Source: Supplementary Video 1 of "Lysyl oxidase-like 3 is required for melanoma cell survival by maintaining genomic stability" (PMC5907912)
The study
The authors alter the level of LOXL3, a lysyl oxidase family enzyme, in human melanoma cell lines and melanocytes, and test what this does to cell growth, DNA damage responses and cell division.

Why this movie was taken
It is the control for two LOXL3 knockdown movies. A375P melanoma cells carry a scrambled control shRNA in a lentiviral vector that also expresses histone H2B-RFP (red, labels chromatin); the knockdown cells carry H2B-GFP instead. Cells were held at G1/S with 2.5 mM thymidine for 20 h, then released into fresh medium. The single panel overlays red fluorescence on transmitted light (grey). Images were taken every 5 min with a 40x objective, starting 4 or 5 h after release (the paper gives both); imaging is described as running to 48 h, but the exact span of this file is not stated and no clock is visible in the frames supplied. Many file frames are duplicates. Scale bar 20 µm.

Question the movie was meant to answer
After release from the thymidine block, what do control cells and their chromatin do over time, do they divide, and how long does any division take?

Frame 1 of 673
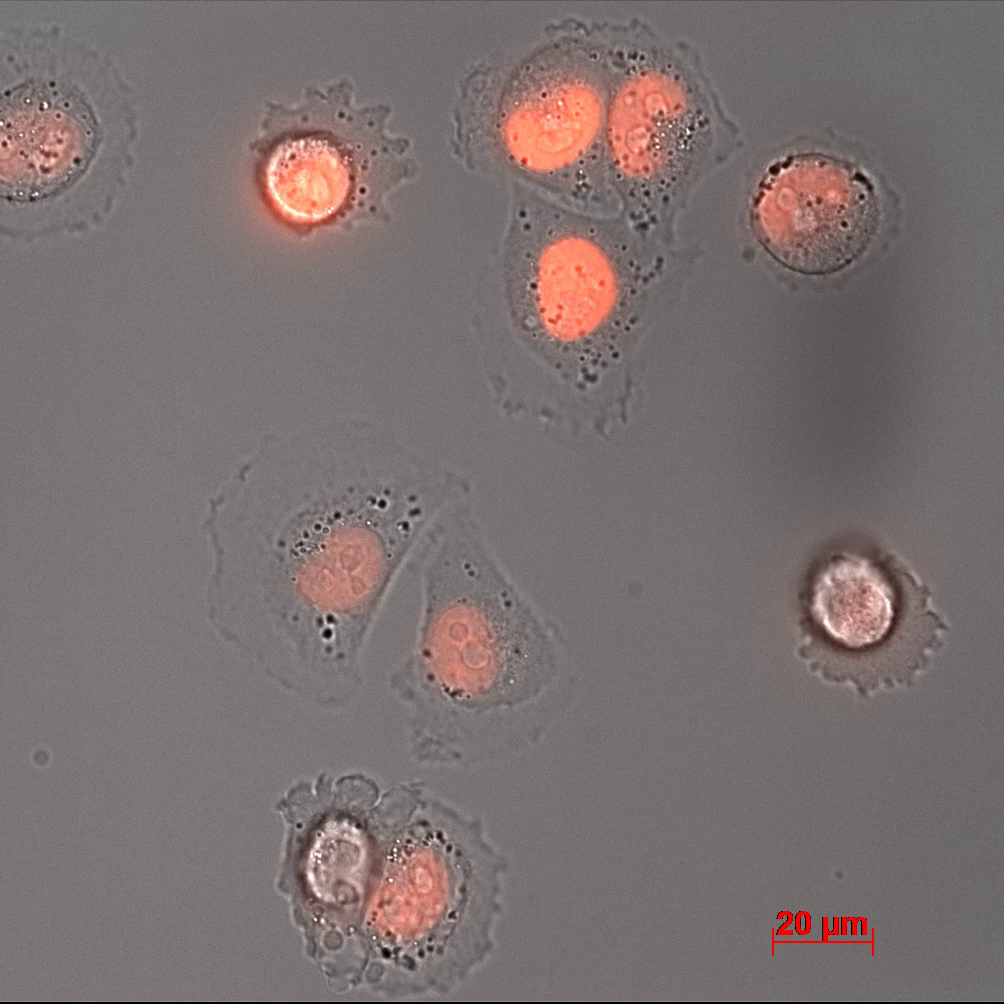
These are A375P melanoma cells carrying a control shRNA, so LOXL3 should be at its normal level and their divisions set the baseline for the knockdowns. H2B-RFP is built into nucleosomes, so it reports where chromatin is and how tightly it is packed. Thymidine excess upsets the nucleotide pools and stalls replication at G1/S; once it is washed out, cells should finish S phase, pass through G2, then condense their chromosomes, round up, segregate them and split. The test is whether these cells do so, and how long it takes.

Four to five hours after release, the cells are probably in S phase or approaching G2, though H2B-RFP cannot separate these stages. The flat, spread cells are clearly in interphase: their chromatin fills smooth oval nuclei, and nucleoli, which normally disassemble in mitosis, are still visible in most. Differences in H2B-RFP brightness between cells probably reflect transgene expression more than DNA content. A few cells are rounded but keep a ruffled skirt of lamella, and one in the lower pair has large blebs. None shows a clear metaphase plate or separating chromatids, so rounding alone does not establish mitosis; weak adhesion or stress could also explain it.

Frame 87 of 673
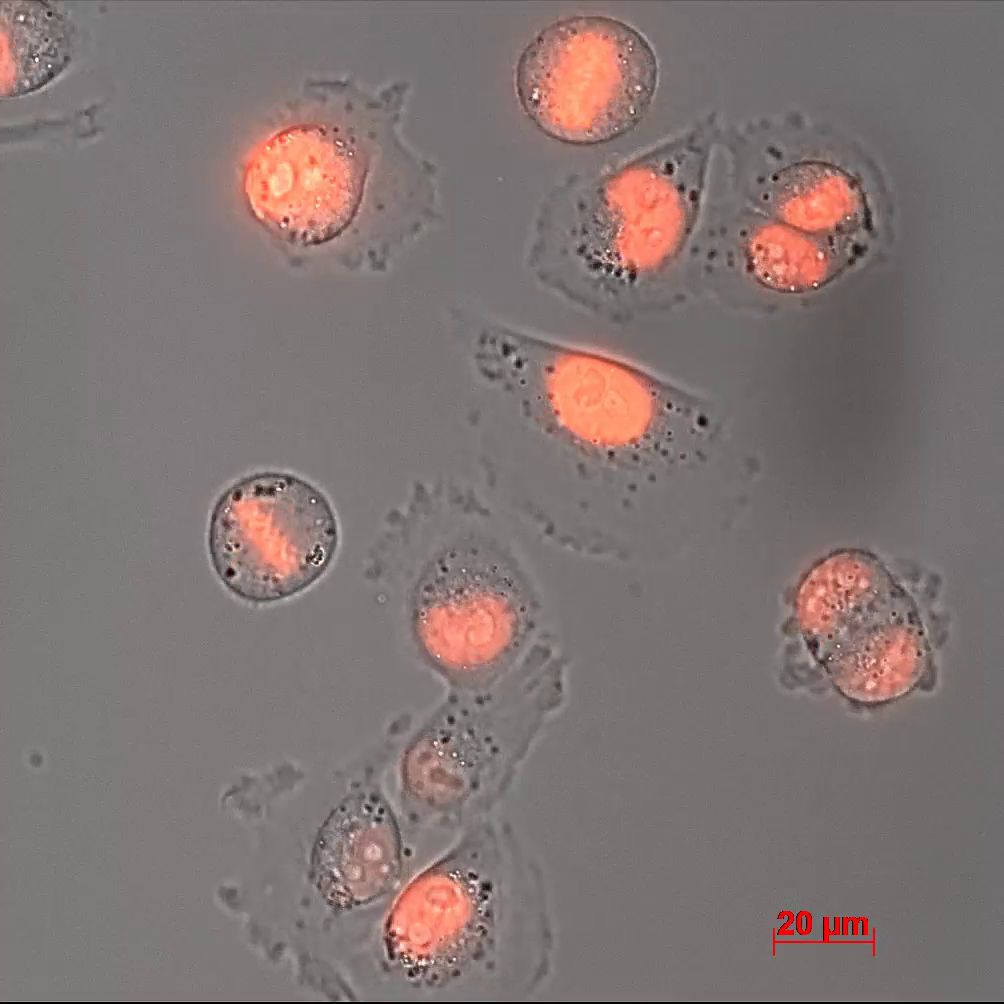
The control cells have come out of the block and are completing mitosis, though not in step. Three have divided. The blebbing partner in the lower pair rounded fully, split and re-spread as two cells; the isolated rounded cell on the right split next. The rounded cell beside the upper cluster, still in interphase at file frame 58, had two separated chromatin masses by 73 and two daughter nuclei with visible nucleoli by 87, so it segregated its chromatin in two and rebuilt nuclei quickly.

Two more cells, flat and in interphase at 73, are now round. The left one holds an edge-on metaphase plate; the upper one has a broader chromatin band, probably prometaphase or a tilted plate. Entry to alignment thus took under about 70 min at 5 min per file frame, less if frames are duplicates.

The brightest cell stays rounded with nucleoli throughout, confirming that rounding alone does not mean mitosis.

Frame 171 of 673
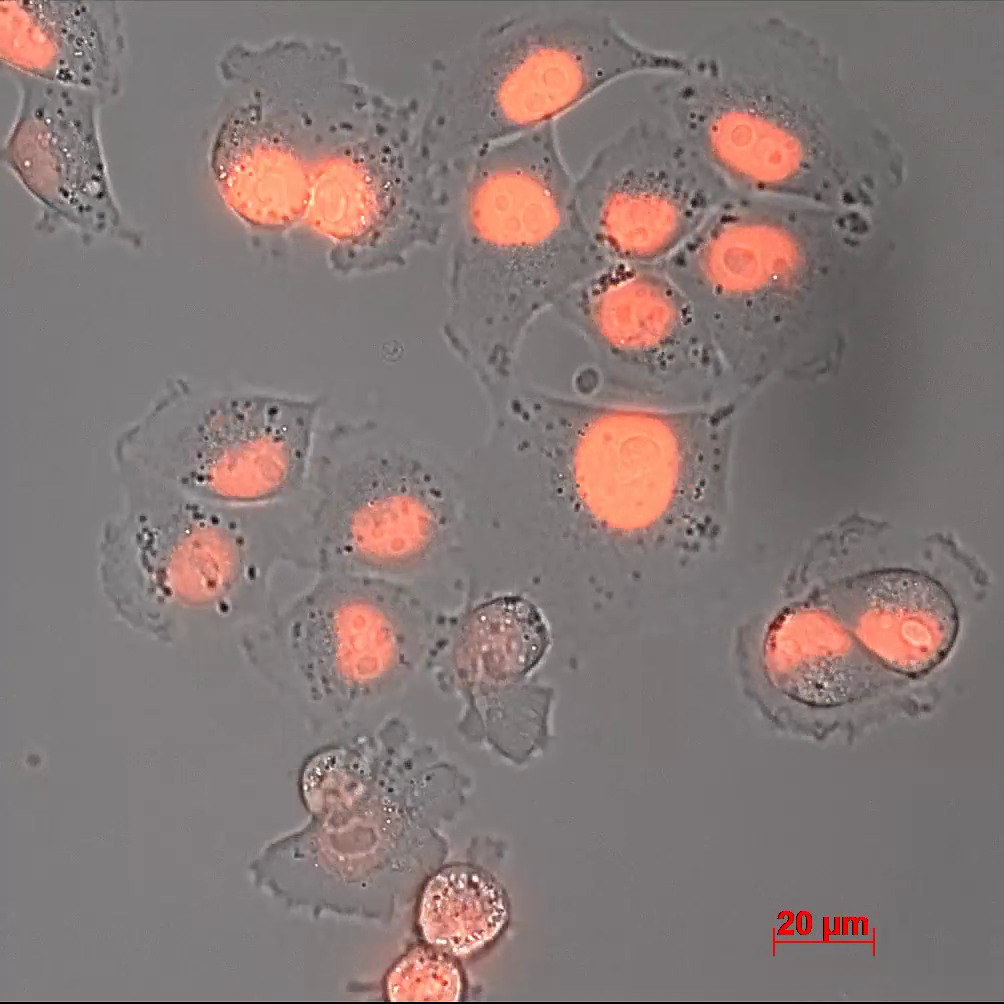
Six more control cells have divided, so the released population is mostly completing mitosis within a shared window. The two cells with aligned chromatin were each two daughters by file frame 101. With the plate no longer present, their spindle checkpoints had presumably been satisfied. The cluster, central and brightest cells followed by 129, and the lowest cell last, becoming two rounded daughters between 157 and 171.

The brightest cell still had nucleoli at 109, rounded completely and lost them by 115, and was splitting into two at 119. Visible mitosis therefore fits within about 10 file frames, under about 50 min at 5 min each, and less if frames are duplicates. Most daughters re-spread with smooth, nucleolated nuclei and no obvious bridges.

The large central cell stays in interphase as its nucleus enlarges, perhaps from continued growth, delayed G2 or flattening. The right-hand sisters press back together inside one rounded outline, their nuclei overlapping at 115, then show a notch between two bodies by 165. Re-adhesion of two weakly attached daughters fits this best, because they had already pulled fully apart.

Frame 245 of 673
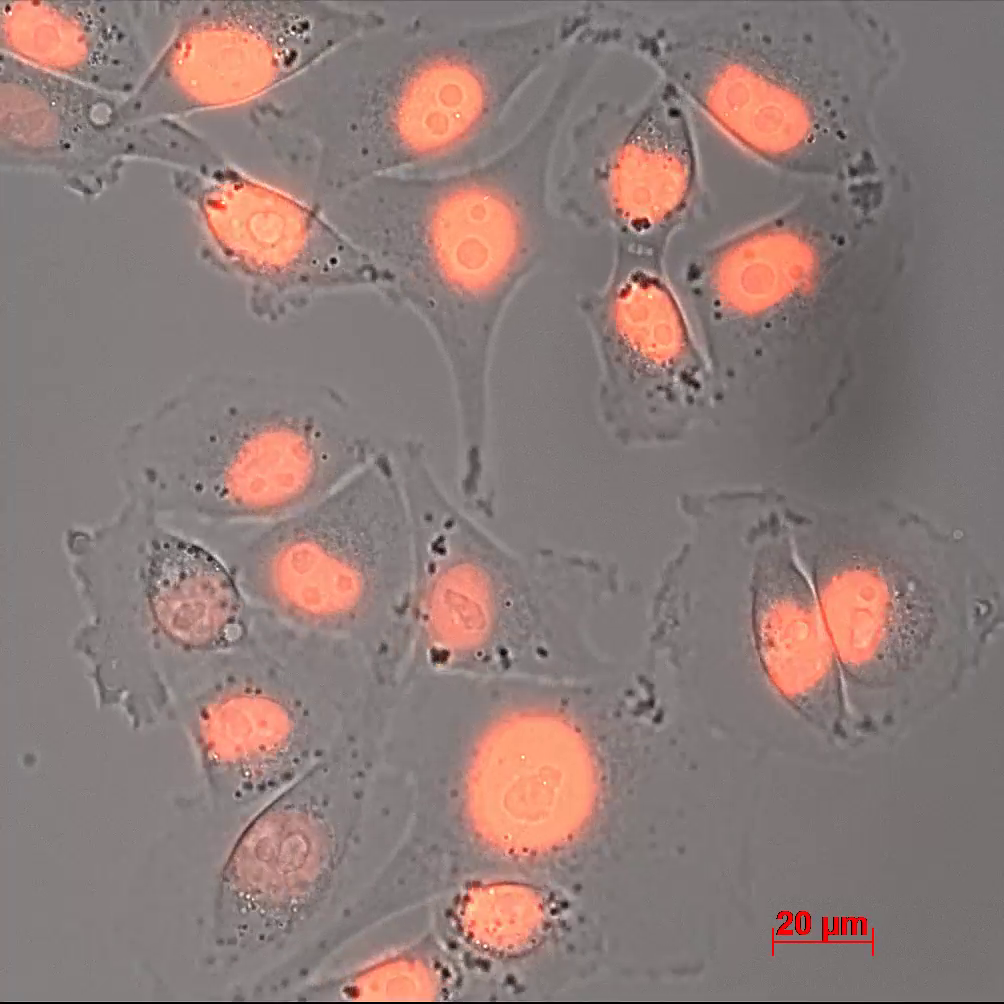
The control cells have passed from division back into interphase. No mitotic figure is visible and the number of nuclei does not rise, so the released wave appears to be over for now, as expected if most daughters are in G1 or early S. The lowest pair and the brightest daughters lose their rounding and re-spread, while many nuclei flatten and show a few prominent nucleoli. This fits rebuilt adhesions and resumed ribosomal RNA synthesis. The daughters also move, and some extend long tails. At 5 min per file frame this took about 6 h at most, far slower than mitosis.

The right-hand sisters now have a clear boundary between separate nuclei, which supports completed cytokinesis, though final abscission cannot be seen.

The large central cell migrates toward the lowest pair without dividing. Its nucleus has widened from about 25 by 22 µm to about 31 by 28 µm, making prolonged G2, flattening or polyploidy possible; H2B-RFP cannot distinguish them.

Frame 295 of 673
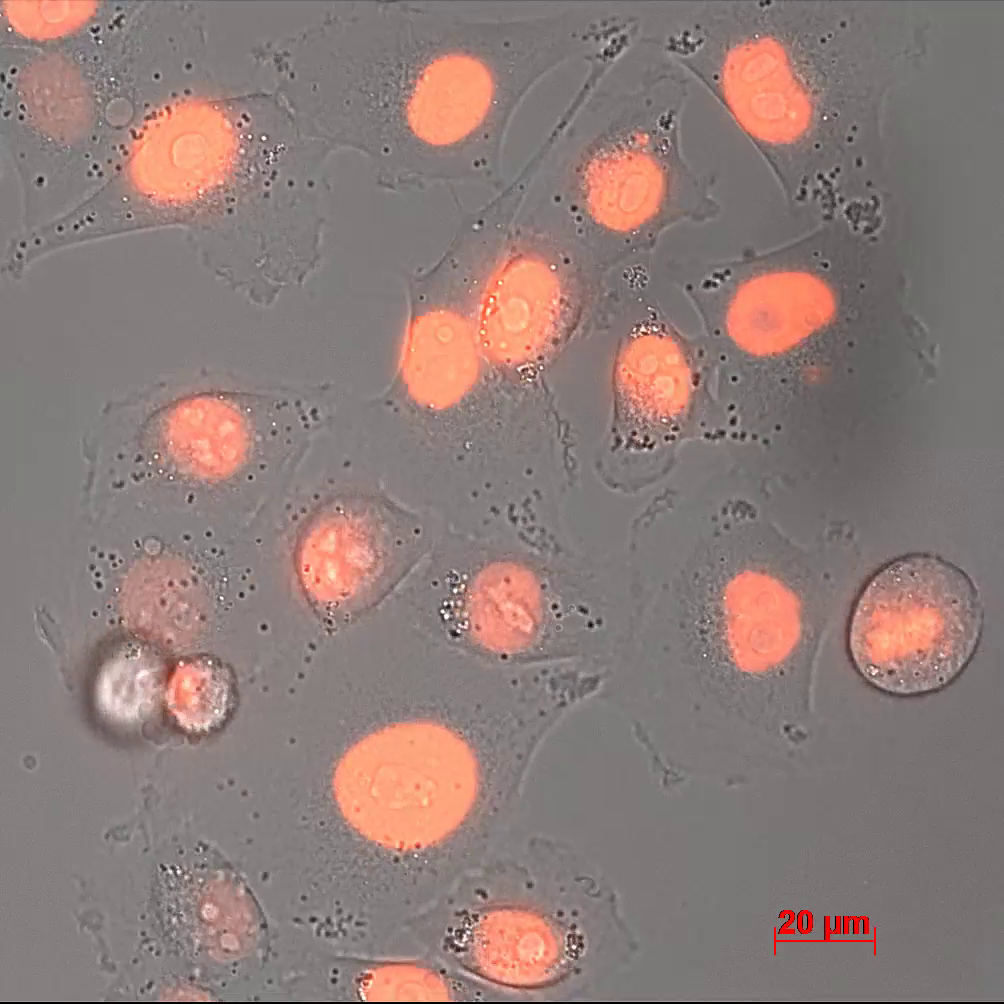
Division resumes in the control cells, and part of it is a second cycle. A weakly labelled lower-left cell, flat at file frame 251, is round by 257, has separated chromatin by 263 and is two unequal cells by 267, under about 80 min at 5 min per file frame; both daughters re-spread by about 287. Its more strongly labelled neighbour then rounds, aligns its chromosomes by 281-283 and splits by 285. That neighbour can be followed back to the left-hand cell that divided near 91, so its cycle took about 195 file frames. Its two daughters now sit side by side, compact: one rebuilds a nucleus, the other stays round and out of the focal plane, probably poorly attached.

The right-hand daughter of the right-hand pair, in interphase at 287, is now round with a broad chromatin band, probably a plate near metaphase. Its sister stays flat and nucleolated. Mitotic entry signals spread through shared cytoplasm, so this mismatch strengthens the case that the pair completed cytokinesis. It also shows synchrony fading.

At the upper right, a knob of H2B-RFP on an interphase nucleus comes free between 255 and 271 and persists beside it, more like a pinched-off nuclear bleb than a chromosome lost in mitosis.

The giant nucleus, now about 29 by 26 µm, still has not divided.

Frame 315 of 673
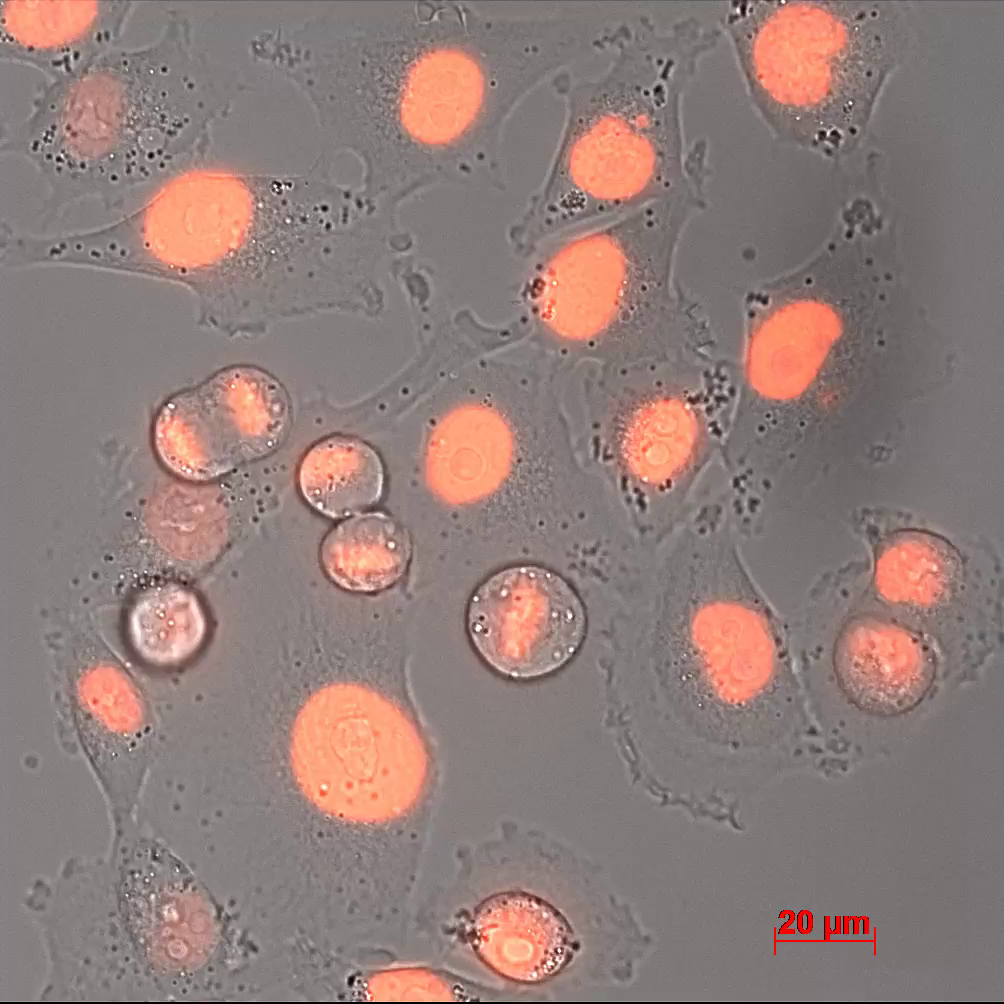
The control cells enter a burst of division in which each mitosis is fast and complete. The right-hand cell, aligned at file frame 297, is two cells by 299, and its daughters are now decondensing chromatin and beginning to re-spread. From flat interphase at 287, division took under about 75 min at 5 min per file frame.

Three neighbours enter almost together. One goes from interphase at 302 to a plate at 308 and two daughters by 312, under about 50 min. Another, in interphase at 305, has separated chromatin and a deep furrow at 315; the third holds a metaphase plate. Such brief alignment suggests rapid checkpoint satisfaction. Their nuclei can be followed back to the first wave: the first two are sisters born from the central cell near 123, and the third is the sister of the lower-left cell that split at 285. Their cycles therefore took about 190 to 225 file frames, and the close timing reflects shared ancestry as well as residual synchrony.

The bottom cell is rounding but keeps nucleoli, so it has not clearly entered mitosis. The giant cell remains in interphase.

Of the lower-left daughters, one has re-spread around an oval nucleus while its sister remains round.

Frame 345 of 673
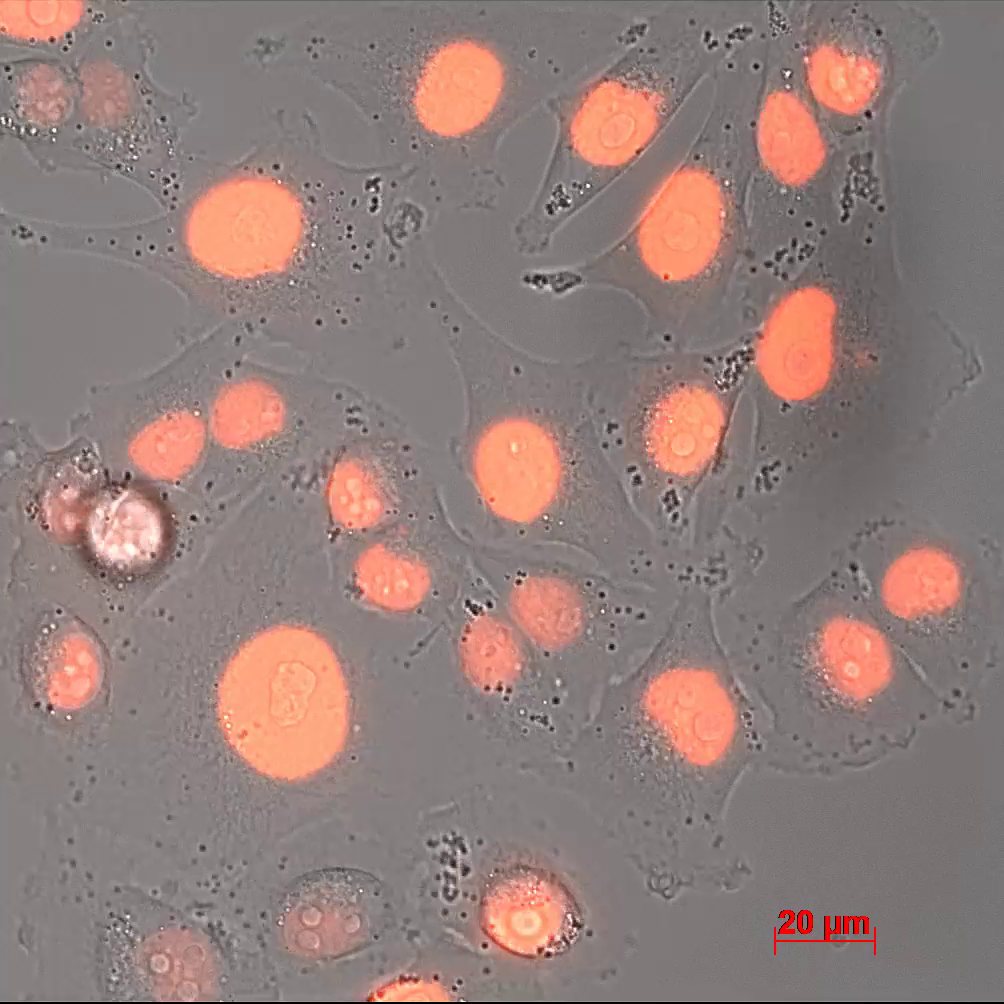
The control cells finish this burst with two-way divisions, then rebuild interphase quickly. The top-right cell keeps nucleoli until file frame 313, is condensing its chromatin and losing them at 315, holds a plate at 319 and has separated its chromatin by 321. Interphase to anaphase therefore fits within about 10 file frames, at most about 50 min at 5 min each. The pale lower-left cell went from flat to furrowing in 10 file frames; the top-left cell went from flat at 325 through a plate at 330 to two daughters by 335.

Most sister pairs now have smooth, nucleolated nuclei in flattening cells, consistent with loss of Cdk1 activity allowing chromatin decondensation, nucleolar reassembly and adhesion. I see no obvious bridges.

The bottom cell never left interphase, so its earlier rounding was not mitotic entry. The giant cell also remains undivided. One daughter of the lower-left division at 285 is still round and clumpy, resting against the newly divided pale sisters, while its own sister has spread below.

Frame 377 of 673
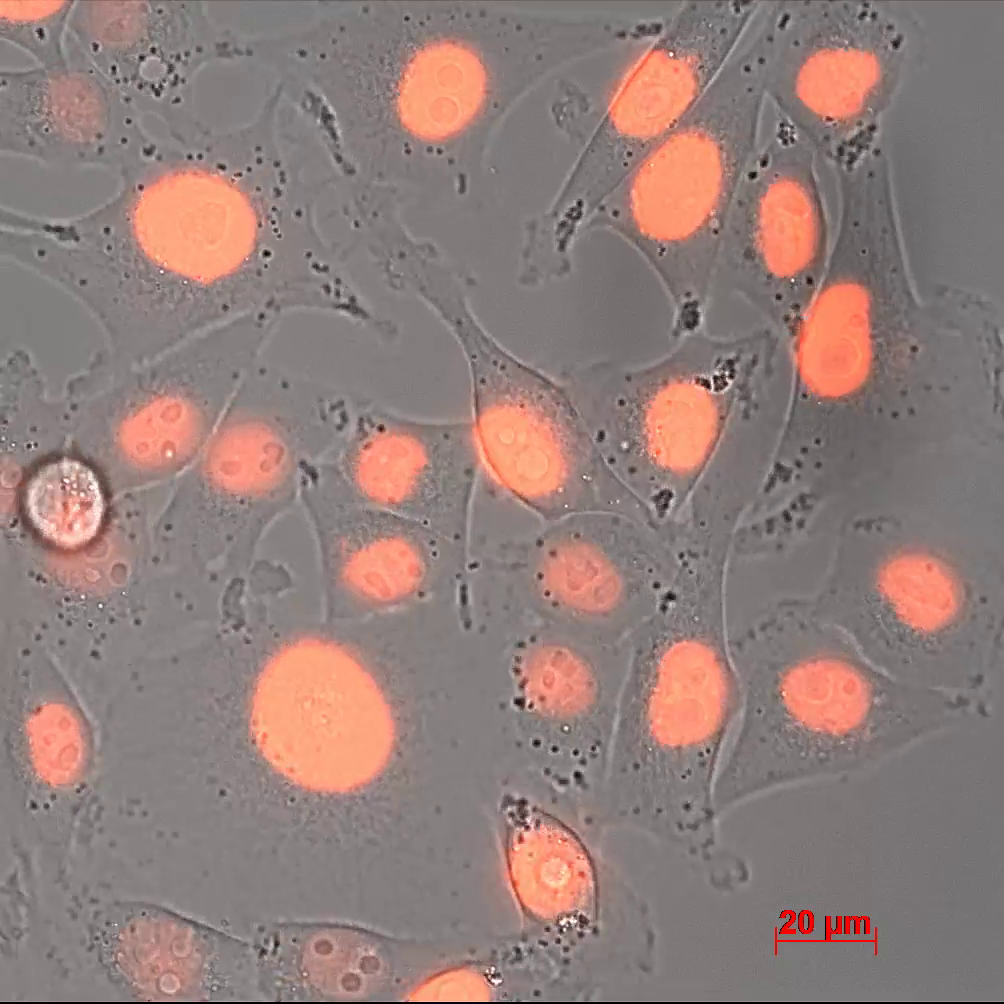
The control cells have finished this burst, and the daughters are settling into interphase, probably G1. No cell rounds up, forms a plate or splits over 32 file frames (at most about 160 min). Sisters flatten and separate instead: the central pale pair's nuclei go from about 14 to 21 µm apart, and the upper-left pair moves apart. A cell border now runs between the two sisters beside the round cell, supporting completed cytokinesis. Nucleoli look sharper in many nuclei, but a focus shift contributes.

A small, faint H2B-RFP body persists beside the lower nucleus of the pair above the giant cell. It could be a micronucleus from a mis-segregated chromosome, though a nuclear bleb or debris is possible, so segregation may not have been flawless.

The bottom cell elongates around its nucleolated nucleus, confirming it was never mitotic. The round daughter from the lower-left division drifts over its neighbours without re-spreading, most likely through poor attachment; death cannot be excluded yet. The giant nucleus, about 32 by 27 µm, remains undivided.

